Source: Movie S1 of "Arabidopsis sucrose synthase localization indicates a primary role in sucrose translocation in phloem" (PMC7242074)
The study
The authors fuse each of the six Arabidopsis sucrose synthase (SuSy) isoforms to yellow fluorescent protein (YFP) under its native promoter, and use live-cell imaging to ask in which tissues, cells and subcellular places each isoform is found. SuSy is an enzyme that reversibly cleaves sucrose into fructose and UDP-glucose.

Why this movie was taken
It is part of the subcellular description of SuSy4. It shows AtSuSy4-YFP in a longitudinal section of a leaf petiole, in what the authors identify as a phloem companion cell; the plant is a sus1/sus4 double mutant carrying SuSy4pro::SuSy4::YFP. Yellow is SuSy4-YFP fluorescence, the only channel shown, in a single panel. Spinning disk confocal, one frame every 5 s, 20 frames, 1 min 35 s in total; the printed clock reads minutes:seconds although it is labelled "sec". Scale bar 10 µm.

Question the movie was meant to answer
How is SuSy4-YFP distributed inside the cell, and does that distribution change or stay the same over time?

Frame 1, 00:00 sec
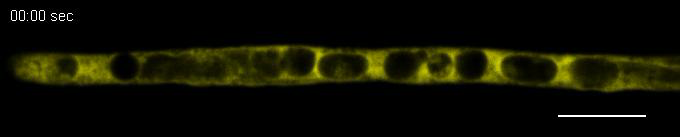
The cell is a phloem companion cell, a slender, cytoplasm-rich partner of the sieve element, which keeps few organelles of its own. In the phloem generally, companion cells supply sieve elements with proteins and energy through plasmodesmata and help load or retrieve sucrose. SuSy can split some of that sucrose into fructose and UDP-glucose, feeding respiration and possibly callose synthesis, although Arabidopsis plants without any SuSy activity still make normal cellulose (PMC9322421). Here SuSy4-YFP, driven by its own promoter in a plant lacking native SUS1 and SUS4, reports where this isoform resides; the series asks whether it stays put, moves or gathers in particular places.

At the start, SuSy4-YFP looks mainly cytosolic. It fills the cell's tapered end, the thick cytoplasmic bridges between organelles and a thin layer along the cell's flanks, with slight graininess but no obvious large aggregates. It is largely excluded from a row of round to oval compartments about 2–6 µm long. Arabidopsis leaf companion cells hold both numerous vacuoles and chloroplasts about 3 µm wide that line up in single file and nearly fill the cell's width (PMC4340910), so the row could contain either or both; nothing here labels them. Fainter signal inside some could be cytoplasm above or below them within the optical section. The long, dim stretch toward the tapered end might include the nucleus, but that is a guess. A cytosolic pool could still include enzyme bound loosely to membranes or actin, and one frame cannot show whether it moves.

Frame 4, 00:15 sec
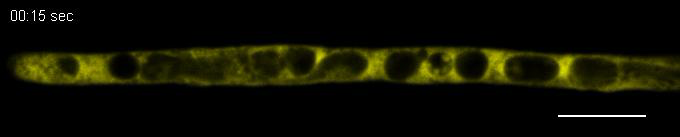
SuSy4-YFP stays cytosolic while the compartments it surrounds change shape. In one oval compartment near mid-cell, the symmetrical outline becomes slanted within the first 5 s, and over the next 10 s its end nearer the tapered tip keeps pressing toward the neighbour on that side. The cytoplasmic bridge between them loses about 60% of its SuSy4 signal along one flank, leaving a thin strip, while the other flank stays a bright wedge, so the enzyme is probably displaced along with the cytosol rather than recruited to a new site. Reshaping this fast suits a soft, fluid-filled vacuole, though a plastid turning or tilting through the focal plane could look similar. Actin–myosin activity is a plausible cause, but actin is not labelled.

The cytoplasm rearranges fastest in the long dim stretch, where the fine pattern of SuSy4-rich patches and gaps changes more in 5 s than elsewhere. In the small mottled compartment the dark patches also regroup from frame to frame, perhaps because organelles that exclude the enzyme are moving there. The bridges keep their places and no SuSy4 aggregates form. Signal in the tapered end rises by about 15%, probably because that end is coming into focus.

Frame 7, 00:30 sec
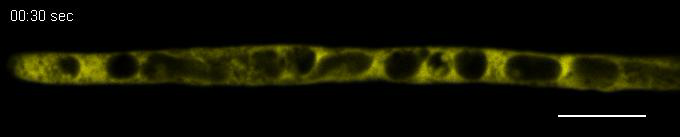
SuSy4-YFP keeps following the cytosol as the mid-cell oval compartment continues to deform. The end of that compartment farther from the cell's tapered tip now advances, by about 0.7 µm in 15 s along one flank and much less along the other. As it does, its blunt outline becomes slanted and the enzyme-filled bridge ahead narrows along one flank but stays broad at the other. A faint wedge of SuSy4-containing cytoplasm indents it or overlaps it within the optical section. This suits a soft vacuole, though tilting through focus remains possible. So slow a boundary shift need not involve fast streaming; local cytoskeletal forces or pressure from neighbouring organelles could suffice.

The mottled compartment keeps rearranging, and the long dim stretch also shifts its internal pattern, making a single rigid nucleus there less convincing. At the tip-facing end of that stretch, a SuSy4-containing patch about 1 µm wide grows clearer, reaching about twice the signal of the dim region around it. It is still only a third as bright as the tapered end, so cytoplasm pushing into or crossing a dark compartment explains it better than an aggregate. Most round compartments hold their shape. A steady pattern elsewhere does not mean immobile enzyme: soluble molecules could exchange freely within it.

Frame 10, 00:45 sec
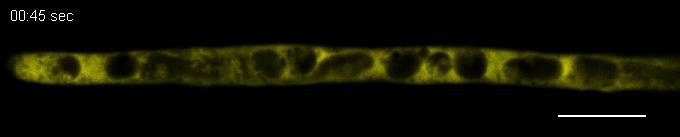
SuSy4-YFP keeps its cytosolic distribution while the mid-cell reshaping nearly stops. The slanted oval compartment stays elongated and its far end shifts by less than 0.3 µm, so whatever pushed or pulled it has probably eased or met resistance from the cytoplasm and its neighbour. It does not spring back over these 15 s.

Closer to the cell's tapered end, a dim compartment beside the long stretch gains a clearer, rounder outline and a darker interior, probably by shifting into the optical section. Within that stretch, SuSy4-rich patches and darker gaps rearrange, and the small patch at its tip-facing end persists and brightens. In the mottled compartment, a bright lobe of enzyme-containing cytoplasm that sat along one edge disappears between 00:40 and 00:45, leaving a dark cap on one flank and weaker patches beneath it. Small organelles moving through the cytoplasm could explain this, as could slight focal shifts.

The large round compartments and the bright bridges beside them persist. The tapered end continues to brighten while the region farthest from it dims by about 10%, so the cell is probably tilting through the optical section. Grain within the bridges changes between frames but forms no lasting clusters, so local organelle motion leaves the enzyme's overall distribution unchanged.

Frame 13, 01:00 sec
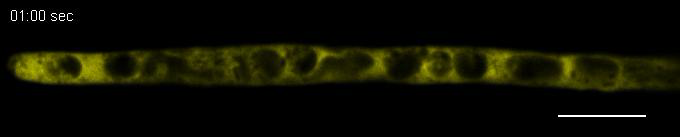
SuSy4-YFP remains cytosolic while the cell's contents keep shifting around it. The mid-cell oval compartment does not resume its advance. Its end nearer the tapered tip becomes hazier and the dark lumen is now clearest at the opposite end, probably because cytoplasm slides over part of it or it tilts out of the optical section.

The mottled compartment changes faster. At 00:55 a SuSy4-containing band separates two darker patches, then by 01:00 the interior is at its most uniform so far inside a clearer rim. This turnover within 5 s suggests enzyme-containing cytoplasm and smaller organelles moving over or around a vacuole. In the long dim stretch, the round patch at the tip-facing end is now sharp, more than twice as bright as its surroundings but only about half as bright as the tapered end, as expected for a pocket of ordinary cytosol.

Farthest from the tip, another compartment gains a sharper rim, and small dark spots show in the cytoplasm beside it. These could be mitochondria, abundant in companion cells (PMC4340910), but are unlabelled. The region there keeps dimming while the tapered end brightens. The bright bridges persist and no SuSy4 clusters form.

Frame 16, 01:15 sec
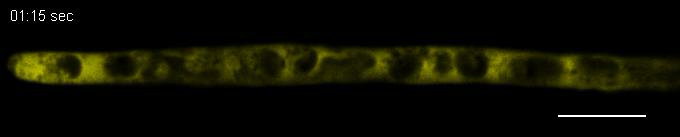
SuSy4-YFP remains in the cytosol while the mid-cell oval compartment changes shape again. The compartment's end nearer the tapered tip, hazy at 01:00, darkens again by 01:05, which fits cytoplasm sliding over it or a tilt through focus better than lasting shrinkage. By 01:15 an enzyme-containing strip along one flank dips into it, leaving a curved, saddle-like lumen. Its far end creeps forward by about 0.3 µm, but the other side of the bridge shifts almost as far, so the compartment is mostly being carried along rather than extending. A soft vacuole pressed by neighbouring cytoplasm would bend like this.

The mottled compartment stays fairly even until 01:10, then regains contrast as a darker centre forms by 01:15. In the long dim stretch, a SuSy4-rich band near the end farther from the tip takes on a rounded outline about 1.5 µm wide by 01:15. It is no brighter than ordinary cytoplasm, so it is probably cytosol between shifting organelles, not an aggregate. A neighbouring grainy patch creeps toward the tip at roughly 0.02 µm/s, far below the 0.6–1.5 µm/s averages measured for organelles and a cytosol-flow tracer in tobacco-family leaf cells (PMC4591342).

Farthest from the tip, the bridges and rims soften and the signal falls by about 15% while the tapered end brightens, which points to tilt through focus more than enzyme loss.

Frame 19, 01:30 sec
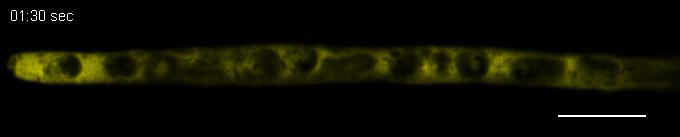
SuSy4-YFP stays cytosolic as the cytoplasm of the long dim stretch is remodelled. The rounded patch I noted at 01:15 loses its outline within 5 s, becoming an uneven streak beside a dark gap, and by 01:30 it is a loose, irregular mesh. The enzyme-rich cytoplasm itself stays in place and fades only after 01:20, so its shape is redrawn rather than the enzyme leaving, which supports cytosol squeezed between moving organelles over a stable aggregate. The rounder patch at the tip-facing end persists but begins to fade.

Farther from the tip, a roughly 1 µm SuSy4-containing spot inside the large round compartment, faint at 01:15, becomes clearer by 01:25 and persists at 01:30, when it seems to join the surrounding cytoplasm. A fainter rounded feature shows in the next compartment, where a similar one was visible early in the series. If these are vacuoles, cytoplasm probably indents them or crosses above or below; enzyme import is not needed to explain it.

The mid-cell oval compartment keeps its saddle shape without further advance, while the mottled one keeps rearranging. The region farthest from the tip loses another 15% or so of its signal, whereas the tapered end holds its brightness, so focus or tilt contributes more than uniform bleaching.

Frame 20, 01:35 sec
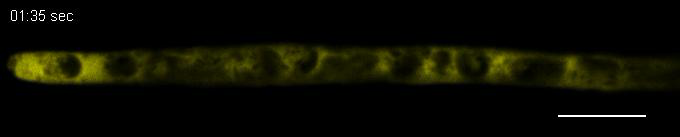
SuSy4-YFP ends the series as it began, spread through the cytosol and largely excluded from the round compartments, while the cytoplasm around them keeps shifting. In this last 5 s, the mid-cell oval compartment loses much of its crisp saddle outline, probably because it tilts in focus or cytoplasm moves over it; with its edge this soft, an advance cannot be judged. The mottled compartment, already patchy, rearranges again around a dark centre.

The SuSy4-containing spot within the large round compartment persists, with a hazy link toward one flank. This supports cytoplasm indenting or overlapping that compartment rather than enzyme entering it. The round patch in the long dim stretch is still there, though fading.

The tapered end is now about 50% brighter than at the start, while the region farthest from it has lost about half its signal. At the tip the small dark pocket has also become darker, whereas most lumens elsewhere have filled with haze, so the optical section probably now cuts the tip near its middle and other parts off-centre; movement of enzyme to the tip is not needed. Over 95 s, SuSy4 shows no lasting recruitment to the cell edge or build-up brighter than ordinary cytosol. That does not rule out weak membrane or actin binding, or slower relocation, and exchange of individual molecules cannot be seen here.

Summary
Companion cells generally support sieve elements with proteins and energy. SuSy4 could contribute by splitting sucrose into fructose and UDP-glucose, although this movie shows the enzyme's location, not its activity. SuSy4-YFP fills the cytosol: the tapered end, the bridges between organelles and the thin layer along the flanks. It is largely excluded from a row of compartments, which could be vacuoles, chloroplasts or both; Arabidopsis leaf companion cells have numerous vacuoles and a single file of chloroplasts about 3 µm wide (PMC4340910).

The mid-cell oval compartment becomes slanted within 5 s, squeezing the bridge on its tip side, and its far end advances by about 0.7 µm between 00:15 and 00:30. It nearly stops by 00:45; its later creep is mostly shared with the bridge beside it. It has a saddle-like lumen at 01:15, which blurs by 01:35. The small mottled compartment changes repeatedly, with bright lobes and dark patches until 00:40, an almost even interior at 01:00 and contrast again from 01:15. The cytoplasm of the long dim stretch turns over fastest. There a round patch of about 1 µm emerges by 00:30 and persists, and a second takes a rounded outline at 01:15, then loosens into a mesh by 01:30. The enzyme apparently follows the cytosol as organelles reshape it.

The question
SuSy4-YFP is distributed through the cytosol, slightly grainy, and largely excluded from round compartments. This pattern stays the same in kind from 00:00 to 01:35, but it is not static: its fine detail changes with every 5 s frame. In the companion movie from the same study, SuSy5-YFP spots in sieve elements hold their pattern almost unchanged over the same time, so the contrast is clear. The authors' legend describes SuSy4-YFP as streaming in the cytoplasm. The frames support cytoplasmic motility, but show local rearrangement and drift of a few hundredths of a micrometre per second rather than a traceable flow along the cell. Flow at the 0.6–1.5 µm/s averages known from tobacco-family leaf cells (PMC4591342) would cover 3–7.5 µm between frames and could be missed.

The movie answers clearly for bulk distribution in this one cell over 95 s, but only partly for movement. Fluorescence outlines cannot distinguish freely soluble enzyme from enzyme weakly bound to membranes or actin, or reveal molecular exchange. Without organelle markers, the compartments, including any nucleus, remain unidentified. Focus change makes the late frames weaker evidence, and slower relocation is untested.

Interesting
1. The mid-cell compartment deforms and then stalls (00:00–00:45), while most neighbours stay rounded. This could reflect a soft vacuole under local cytoskeletal force, among stiffer chloroplasts. I am moderately sure it deforms, but unsure of the cause. Tonoplast and chlorophyll signals with three-dimensional imaging, plus actin or myosin inhibition, would test this.

2. SuSy4-containing spots appear inside two dark compartments, one in the long dim stretch (clear from about 00:30) and one in a large round compartment (clear by 01:25). Both last to the end. Cytoplasm probably indents or crosses these compartments, since neither spot is brighter than ordinary cytosol; a focal shift could bring such a feature into view. I am confident of the spots, less so of their nature. Z-stacks with a tonoplast marker would decide.

3. The tapered end brightens by about 50% while the region farthest from it loses about half its signal (00:00 versus 01:35), and total signal falls by about a quarter, mostly after 00:30. Detail blurs everywhere except at the tip, so the cell or focal plane probably tilts, with some bleaching; a genuine shift of SuSy4 toward the tip is less likely but not excluded. Z-stacks with a free cytosolic reference protein would separate these, and photobleaching recovery would show how freely SuSy4 exchanges.

